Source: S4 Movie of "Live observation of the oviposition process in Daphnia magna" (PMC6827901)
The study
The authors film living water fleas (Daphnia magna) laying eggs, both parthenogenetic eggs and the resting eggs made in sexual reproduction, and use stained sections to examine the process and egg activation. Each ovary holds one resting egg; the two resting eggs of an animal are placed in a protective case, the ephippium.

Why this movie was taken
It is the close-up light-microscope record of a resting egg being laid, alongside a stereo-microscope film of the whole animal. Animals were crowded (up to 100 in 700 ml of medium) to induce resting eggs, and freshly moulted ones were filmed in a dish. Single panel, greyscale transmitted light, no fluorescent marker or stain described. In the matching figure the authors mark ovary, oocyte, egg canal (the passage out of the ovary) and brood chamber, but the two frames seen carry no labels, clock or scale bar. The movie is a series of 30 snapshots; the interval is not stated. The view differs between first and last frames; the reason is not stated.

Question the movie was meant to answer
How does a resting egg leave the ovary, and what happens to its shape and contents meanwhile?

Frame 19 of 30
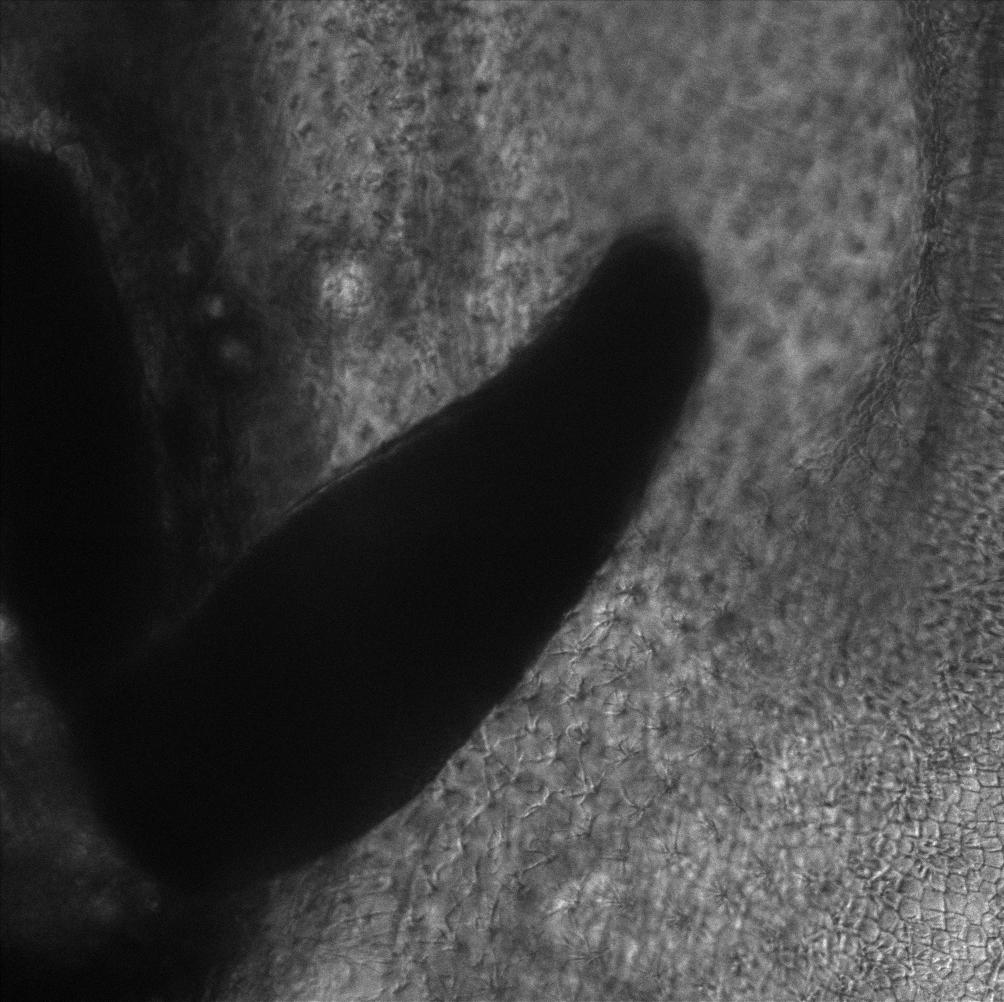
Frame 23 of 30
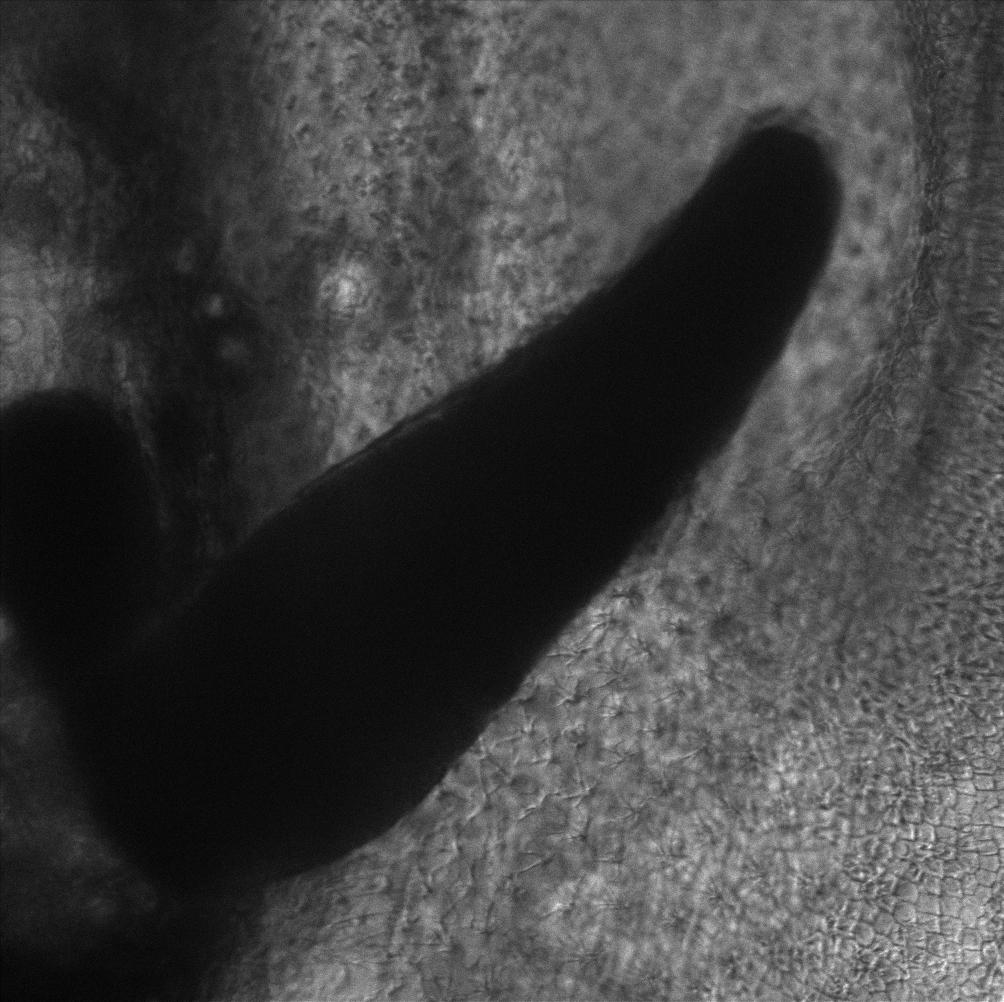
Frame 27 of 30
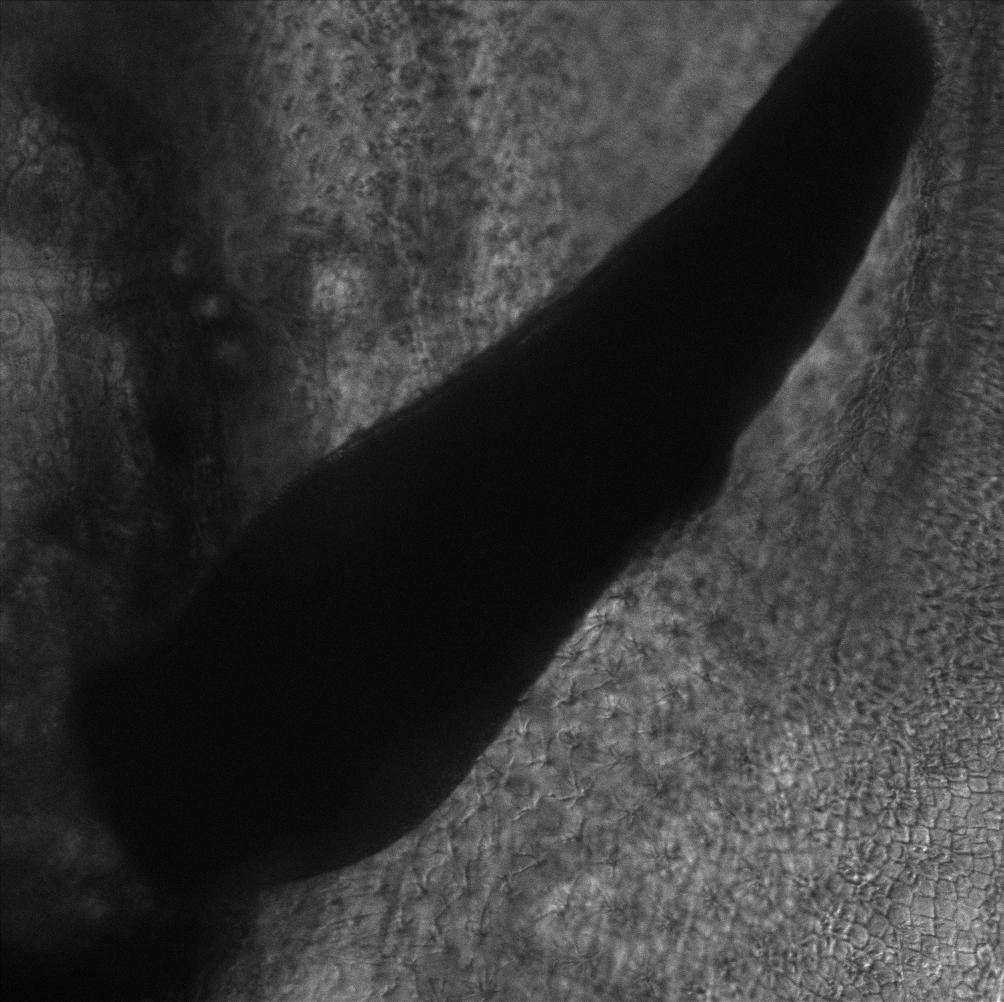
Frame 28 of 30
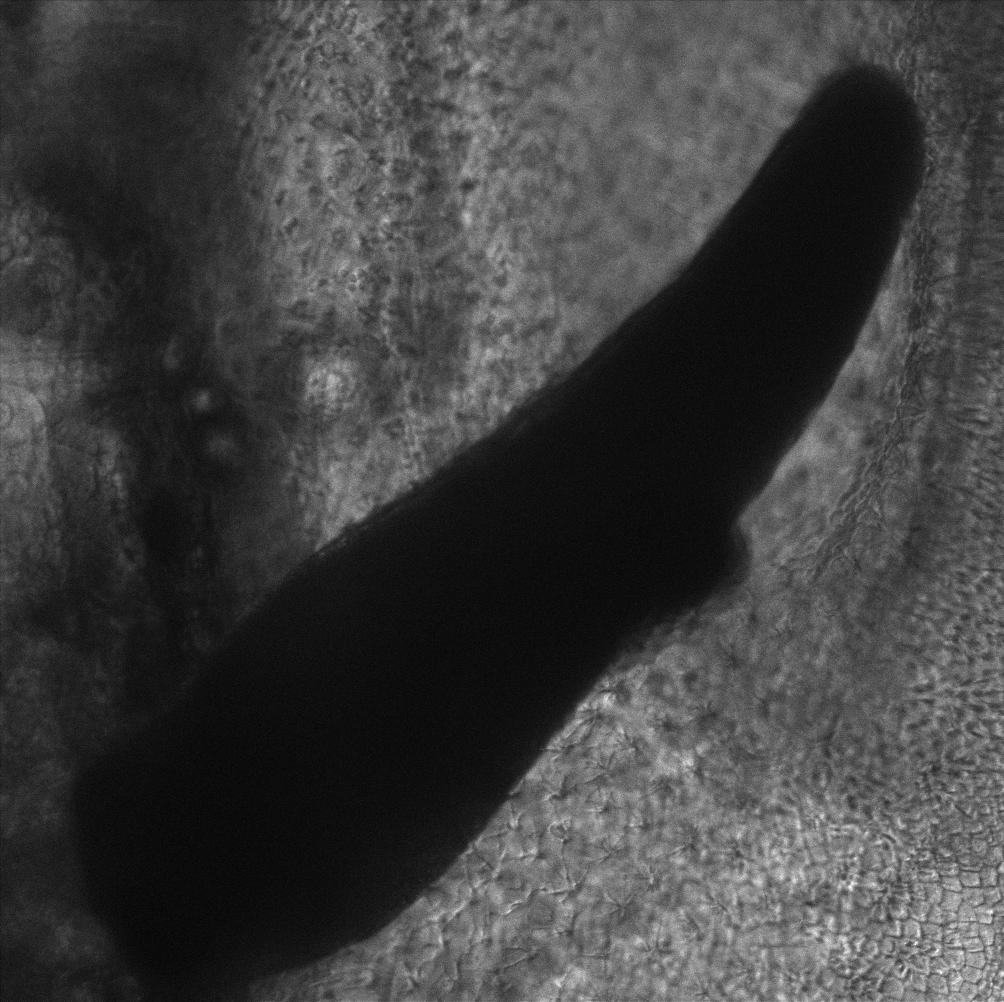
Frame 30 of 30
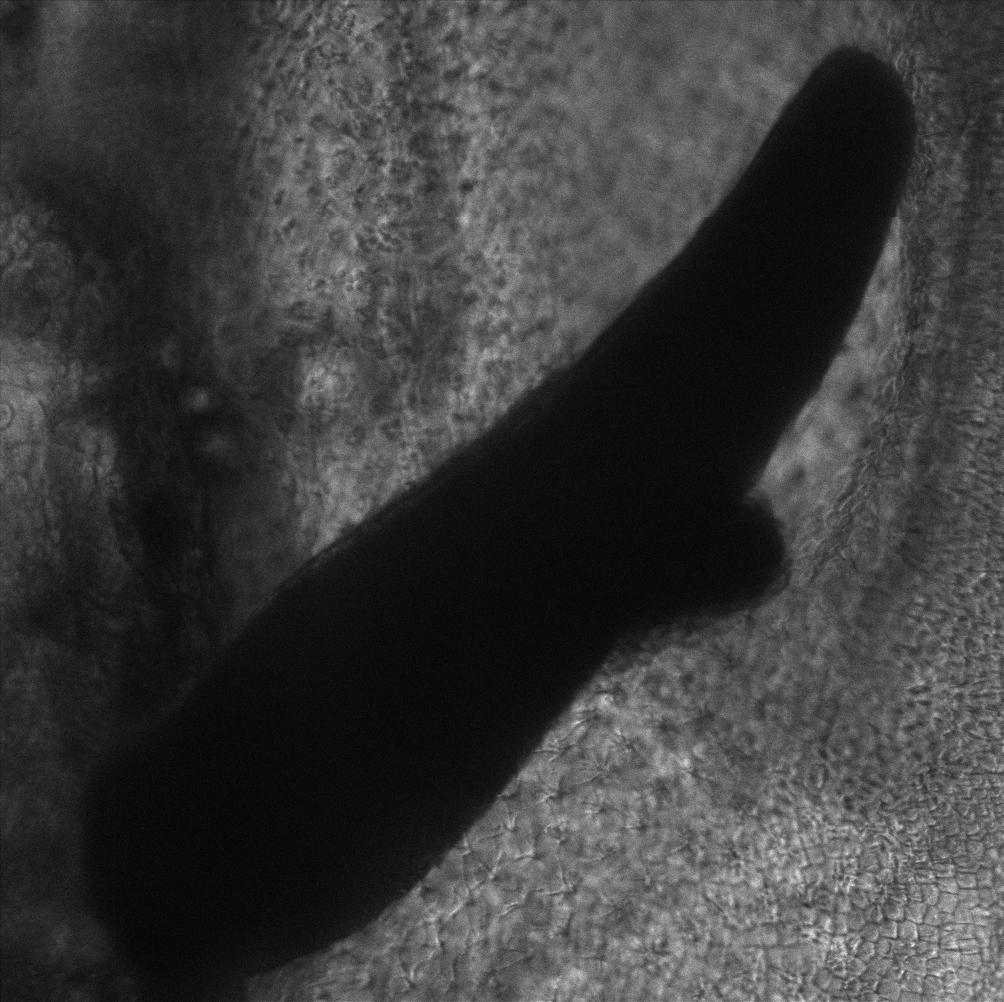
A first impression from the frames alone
A second blunt front appears beside the emerged egg and advances step by step, possibly the other ovary's egg laid with a delay. In the frames, the carapace-side margin is slightly irregular around frame 25, forms a shoulder at 26-27, and becomes a blunt lobe with a sharp notch by 28-30. Relative to the globules the lobe tip moves outward at a pace broadly like that of the first egg's nose, and its blunt tip is about as wide as that nose. From the background, each ovary holds one resting egg, so a second egg must be laid. Inference: the lobe is the front of the second egg, and the two ovaries empty in a staggered, overlapping order. That would mean expulsion is at least partly controlled or gated ovary by ovary, rather than by one body-wide push emptying both sides together.

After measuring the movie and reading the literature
Two resting eggs laid with overlapping timing
As one resting egg of a water flea finishes squeezing out of its ovary, a second blunt front comes out from beside it and keeps advancing, most likely the other ovary's egg; in this one animal the two eggs did not finish together.

What cannot be tested comes first. No file shows the boundary between egg and lobe, the other ovary, or what happens after frame 30. A delayed start of a second egg, and separate control of the two ovaries, are therefore untested.

A Daphnia making resting eggs has two ovaries with one egg each. The movie follows one egg being squeezed through its canal. The first reader noticed a second blunt front near the end and asked whether it was the other ovary's egg.

The front is real, in this one animal. After registration to fixed globules, the carapace-side margin has no measurable bump until frame 25, then one that grows from 17 to 84 pixels over frames 26-30. Its tip is as sharp and nearly as round as the egg's nose. The first nose, which had moved about 37 pixels per frame, almost stops at frame 27 as its ovary empties. The lobe then moves 22 to 36 pixels per frame. A lobe that advances after its supposed source has emptied is better explained by another source.

The better evidence is the other resting-egg movie. In S3 the dark mass is forked at the front from the first frame, while the near ovary still holds a shrinking knob. Later it has two diverging tails and a gap between the bodies. I read this as two eggs present together, in 2 of 2 resting-egg animals. Only S4 shows different endings; S3 cannot test that.

Some measurements pull the other way. As the lobe grows, the front of the egg bends away and its rear narrows slightly, which a single soft egg changing shape could also do. In S1 a single detached egg seems to become two-lobed. The silhouette is darker behind the lobe than ahead of it, but part of that difference exists long before the lobe and weakens at the rear later, so it carries little weight. A glare model gave no support.

In Fig 3B the authors' outline includes the shoulder at 26 s but leaves the lobe out at 30 s. Neither text, legend nor reviewer response mentions it, and Fig 3A crops the fork away.

I commit to a second egg, about 80% likely. Two eggs from two ovaries is expected anatomy. What I did not find in print, in a limited search without the old monographs, is their relative timing. One shared push through two unequal canals would explain it as well as separate control. Filming from the back would settle it.

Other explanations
1. A bulge of the same soft egg (about 17%). For: in S1 one detached egg appears to become two-lobed between frames 2551 and 2601; no boundary is visible inside the black silhouette; rear width falls 282 to 266 px over frames 27-30, mostly at the 27-28 stage move; the front bends away as the lobe grows. Against: front width is constant (174, 169, 173, 173 px) and the nose does not retreat; growth is fastest after the ovary has emptied; sharp notch; authors exclude it at 30 s; S3 shows two bodies. 
2. Two eggs that started together, the lobe only uncovered by viewing angle (a variant of the two-egg reading, perhaps 30% of it). For: the interior dark asymmetry is present from frames 14-19. Against: the first nose has nearly stopped while the lobe advances, so the endings differ, unless the second egg is being shifted whole. 
3. Another body part or gut content drifting in (about 3%). Against: same opacity, edge and rounded tip as the egg, steady forward motion. 
4. Focus, drift, splice or threshold artefact (under 1%). Against: registration 0.98-0.99 in frames 26-30, and plain to the eye.

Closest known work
Nearest, opened: PMC6827901 (source). Same: the movie, the lobe visible and left outside the traced egg, two resting eggs from two ovaries. Left as new: naming the lobe as the probable second egg, and the overlap of the two eggs in time. PMC4863008 (opened for passages on ovaries and eggs): two eggs per D. magna resting-egg case; nothing on how or in what order they are laid. PMC4108089 (opened for passages): D. magna staging starts at release of subitaneous eggs; no ovary-by-ovary timing in those passages. Not opened, titles and abstracts only: PMC10190107 (genes of resting-egg production) and PMC1526757 (contraction of fly ovary and oviduct, a distant analogy). Older cladoceran monographs were not reachable, so absence in print is weakly tested.

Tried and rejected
A glare model fitted inside the silhouette to reveal overlap left residuals along both edges in frames well before the lobe, so it gave no support. Segmenting the S3 fork to compare the two prongs failed: camera moves and exposure changed the outline, so no order or speed is claimed for S3. Circle fits at the lobe tip in frames 28-29 picked the wrong point; only frame 30 is used. Lobe-tip positions in frames 25-27 picked the egg flank and are not used. In frames 1-8 the nose search of a check picked the ovary; nose speeds use frames 15-30 of a check only. Volume bookkeeping was not attempted: the other ovary is out of sight.

